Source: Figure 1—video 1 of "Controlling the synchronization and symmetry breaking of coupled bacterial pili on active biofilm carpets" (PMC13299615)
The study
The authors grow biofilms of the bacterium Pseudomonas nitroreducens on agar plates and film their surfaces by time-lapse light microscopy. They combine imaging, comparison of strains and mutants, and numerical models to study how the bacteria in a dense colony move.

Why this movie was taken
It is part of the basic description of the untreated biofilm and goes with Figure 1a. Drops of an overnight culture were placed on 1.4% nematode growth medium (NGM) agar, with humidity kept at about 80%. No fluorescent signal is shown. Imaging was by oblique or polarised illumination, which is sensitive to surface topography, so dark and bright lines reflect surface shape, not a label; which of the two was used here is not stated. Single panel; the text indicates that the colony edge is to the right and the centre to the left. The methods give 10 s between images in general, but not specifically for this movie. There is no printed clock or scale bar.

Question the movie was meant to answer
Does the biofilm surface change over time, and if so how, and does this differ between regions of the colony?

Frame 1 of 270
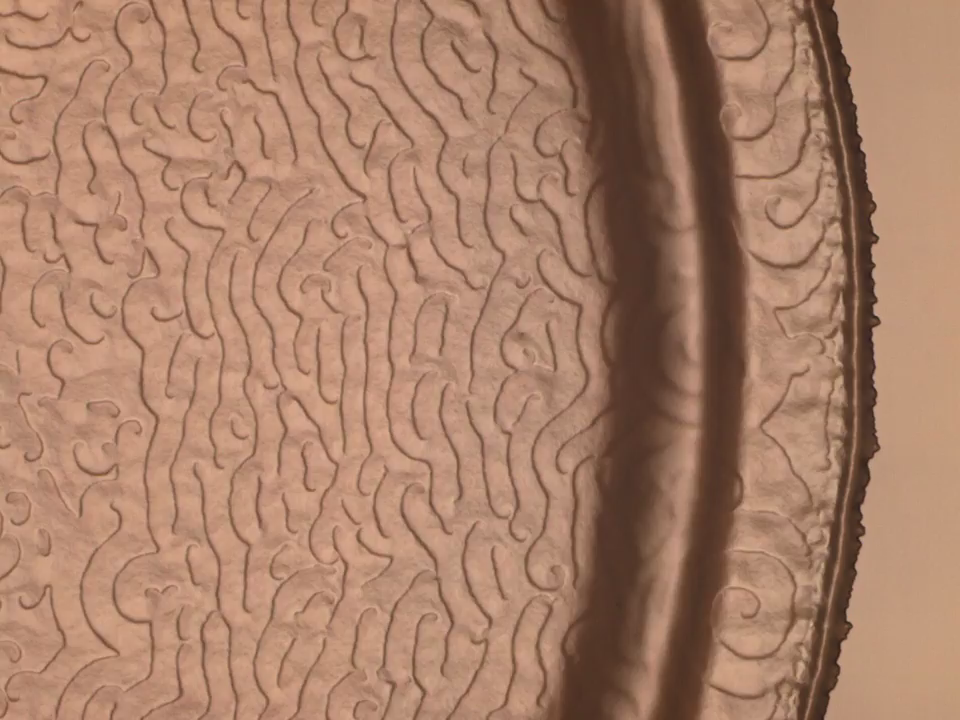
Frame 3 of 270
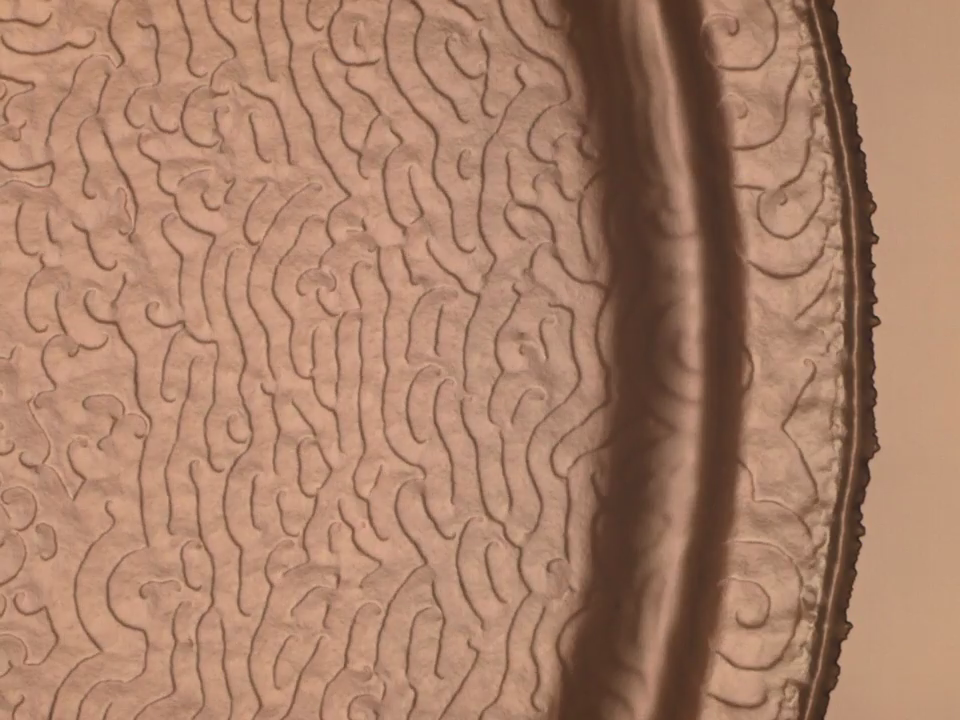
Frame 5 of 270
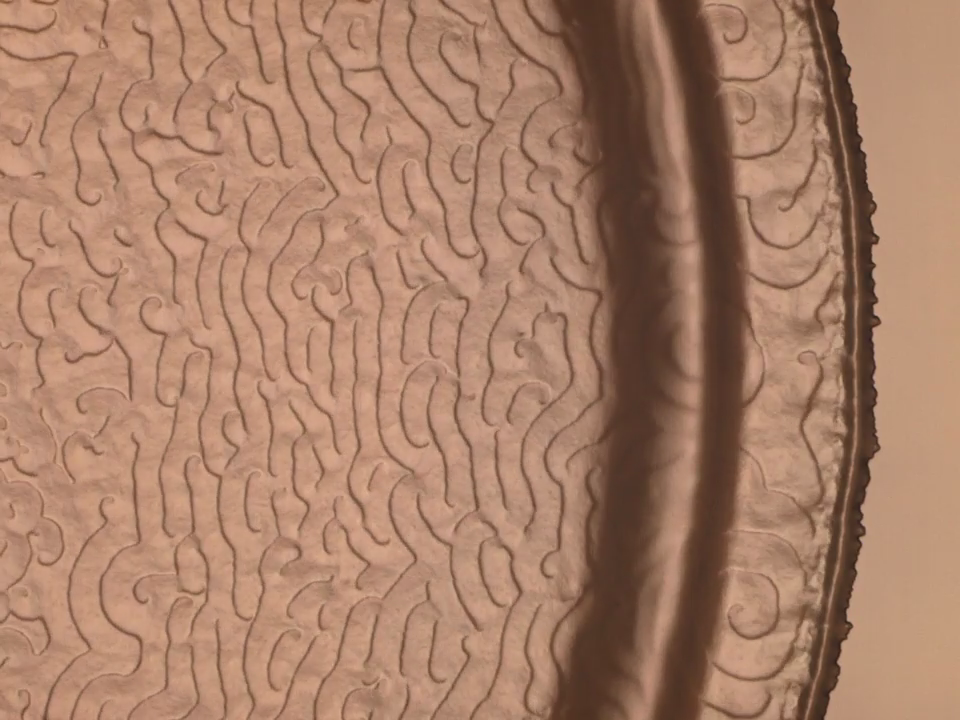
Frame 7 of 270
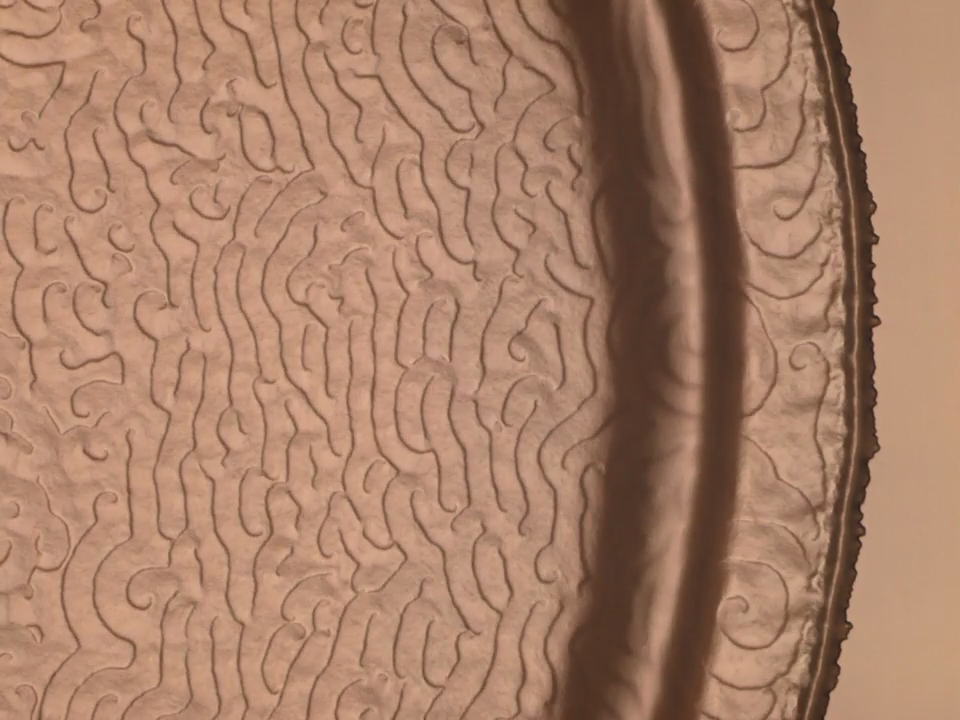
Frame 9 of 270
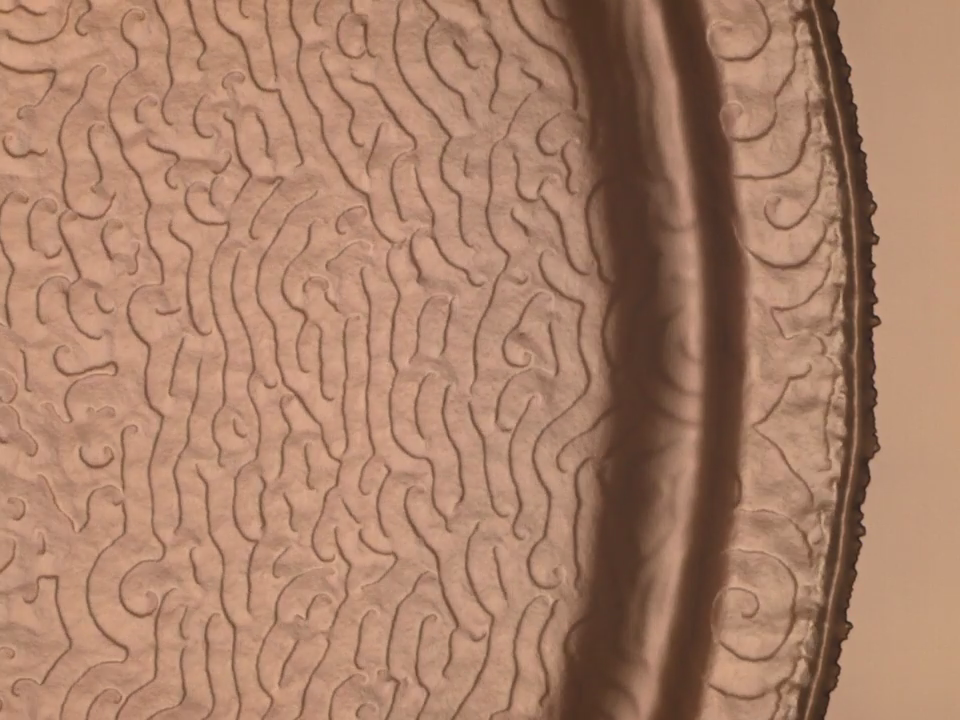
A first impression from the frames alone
A dense bacterial colony behaves as an active wave medium, with travelling fronts and spiral rotors repeating about every 8-10 frames. Frames 1-9 show relief lines travelling, breaking, rejoining and curling into spirals, while the ridge and margin bumps stay put. Later frames show the same circuits repeating for more than 25 cycles. Growth is far slower, since the margin moves only about a tenth of the outer zone's width in the whole movie, so packed cells probably displace or tilt in a coordinated, self-sustaining sequence. Fronts run toward the centre inside the ridge, and toward the edge and along the rim outside it. The background names neither waves nor spirals. The driver (for example type IV pili retraction, flagella or fluid flow) cannot be read from this movie.

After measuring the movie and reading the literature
Waves and spirals cross a bacterial colony
The surface of this packed bacterial colony carries real, steadily repeating waves and spirals that travel mostly from near the edge toward the centre, which is exactly what the source paper reports.

The surface of this colony does carry travelling waves. Dark relief lines move, break, join and curl into rotating spirals, while the ridge and the margin bumps stay where they are. The motion is not an imaging fault: static features hold to within 0.08 px, frame-to-frame change is uniform, and bare agar is silent. The same pattern returns nine frames later in the interior (r = 0.89) and eight frames later in the outer zone (0.86). Growth is far slower; the margin advances 13.7 px in the whole movie. This is one colony. Nothing in the movie tests the cause.

The rhythm is graded. Over 229 frames the outer zone completes 28.9 cycles and the left border of the view 23.0. Between x 150 and 550, 96-97% of local wave vectors point to the centre; at the left border only 79% do, and in the outer zone 34%. The first reader's description of direction is therefore right in the main. Whether the ridge divides two wave systems is open. One kymograph line shows fronts moving over the ridge from a source just outside it. Phase lock from the inner half of the ridge to the outer zone is high at three of six heights and low at three; from the inner side of the ridge it is low at all six.

Wave behaviour repeats in three of five other movies opened. Figure 1-video 2 and Figure 6-video 1 show inward fronts in the interior and sources near the edge; Figure 3-video 1 shows target waves and spirals. Figure 1-videos 4 and 5 gave no rhythm, but their unknown timing makes them weak controls.

None of this is new relative to the source. Its title, abstract and Figure 1a concern these waves, and the caption of this very movie describes edge spirals driving planar waves to the centre. It plots the longer period at the centre, reverses direction with temperature, and names pili as driver from PA14 mutants. That driver in P. nitroreducens remains an inference by analogy. The paper cites an earlier report of pili-driven spirals in P. aeruginosa, which I could not find in PubMed Central. Myxococcus ripples, the nearest other paper opened, are a different kind: density waves that seem to pass through each other.

The text read does not state that about a fifth of the cycles are missing at the left border. How they are lost was not tested, and it is an expected consequence of the gradient. The finding is real, correctly read, and already the main result of its source.

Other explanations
1. Imaging artefact (drift, flicker, splicing, aliasing): for, nothing; against, static features hold to 0.08 px, agar is silent, and fronts move by a fraction of a wavelength per frame. Likelihood below 0.01.
2. Static wrinkles, or growth and drying buckling: for, lines look like relief; against, lines travel and the pattern returns each cycle (r 0.89), while the margin moves 13.7 px in 270 frames. Likelihood below 0.01.
3. Cell-density ripples like Myxococcus: for, travelling bacterial bands; against, Myxococcus counter-moving waves appear to pass through each other, whereas here fronts curl into spirals, and the source reports no wave in GFP. I did not test front collisions. Likelihood 0.05.
4. The ridge as a divide between two wave systems (the first reader's split): for, phase lock between the inner side of the ridge (x=560) and the outer zone (x=780) is low at 6 of 6 heights (0.11-0.53); against, lock between the inner half of the ridge (x=640) and x=780 is 0.99, 0.94 and 0.75 at 3 of 6 heights, but 0.15, 0.14 and 0.23 at the other 3; x=580 against 740 gives 0.93 and 0.78 at two, 0.13-0.55 at four. Waves are seen moving over the ridge at y=100. So waves do enter the ridge from the outside at some heights, but a shared rhythm right through it was not shown. One missed cycle lowers this measure strongly. Likelihood that the ridge matters as a boundary: 0.35.

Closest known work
PMC13299615 (source paper, opened): the same finding in the same movie, plus mutants, a frequency gradient and models. Nothing of the submitted finding is left as new. 
PMC3459850 (opened): Myxococcus rippling, travelling bands in a bacterial colony; differs in being density waves that appear to pass through each other, linked to cell reversals; its one mention of spirals in the passages read is a Dictyostelium reference. 
Liu et al. 2024a, cited in the source for pili-driven spiral waves in P. aeruginosa: not found in PMC, not opened; according to the source the dynamics are similar, and the present waves differ in being confined to the surface and broken in left-right symmetry. 
PMC2699541 (listed in a check, not opened): spiral waves in Dictyostelium, a different, eukaryotic system.

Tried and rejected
Drift, splicing and flicker as causes. Single-frame phase correlation gave a false 13.6 px shift at frame 6, because the ridge itself carries waves; time-averaged images corrected it. A shared rhythm through the whole ridge: not shown (0 of 6 heights for x=560 against 780), so my earlier wording that edge sources entrain tissue across the ridge is withdrawn. Period in Figure 6-video 1: a 38-frame peak sat on the lowest frequency searched, and autocorrelation and low-frequency spectra gave no clean peak, and a strip-shift direction test gave 0 px per frame; only the kymograph shows direction. Figure 3-video 1 was decoded at every second frame, so its 2.4-frame period may be aliased and is not used. Figure 1-videos 4 and 5 show no rhythm, but with unknown intervals this is weak evidence.

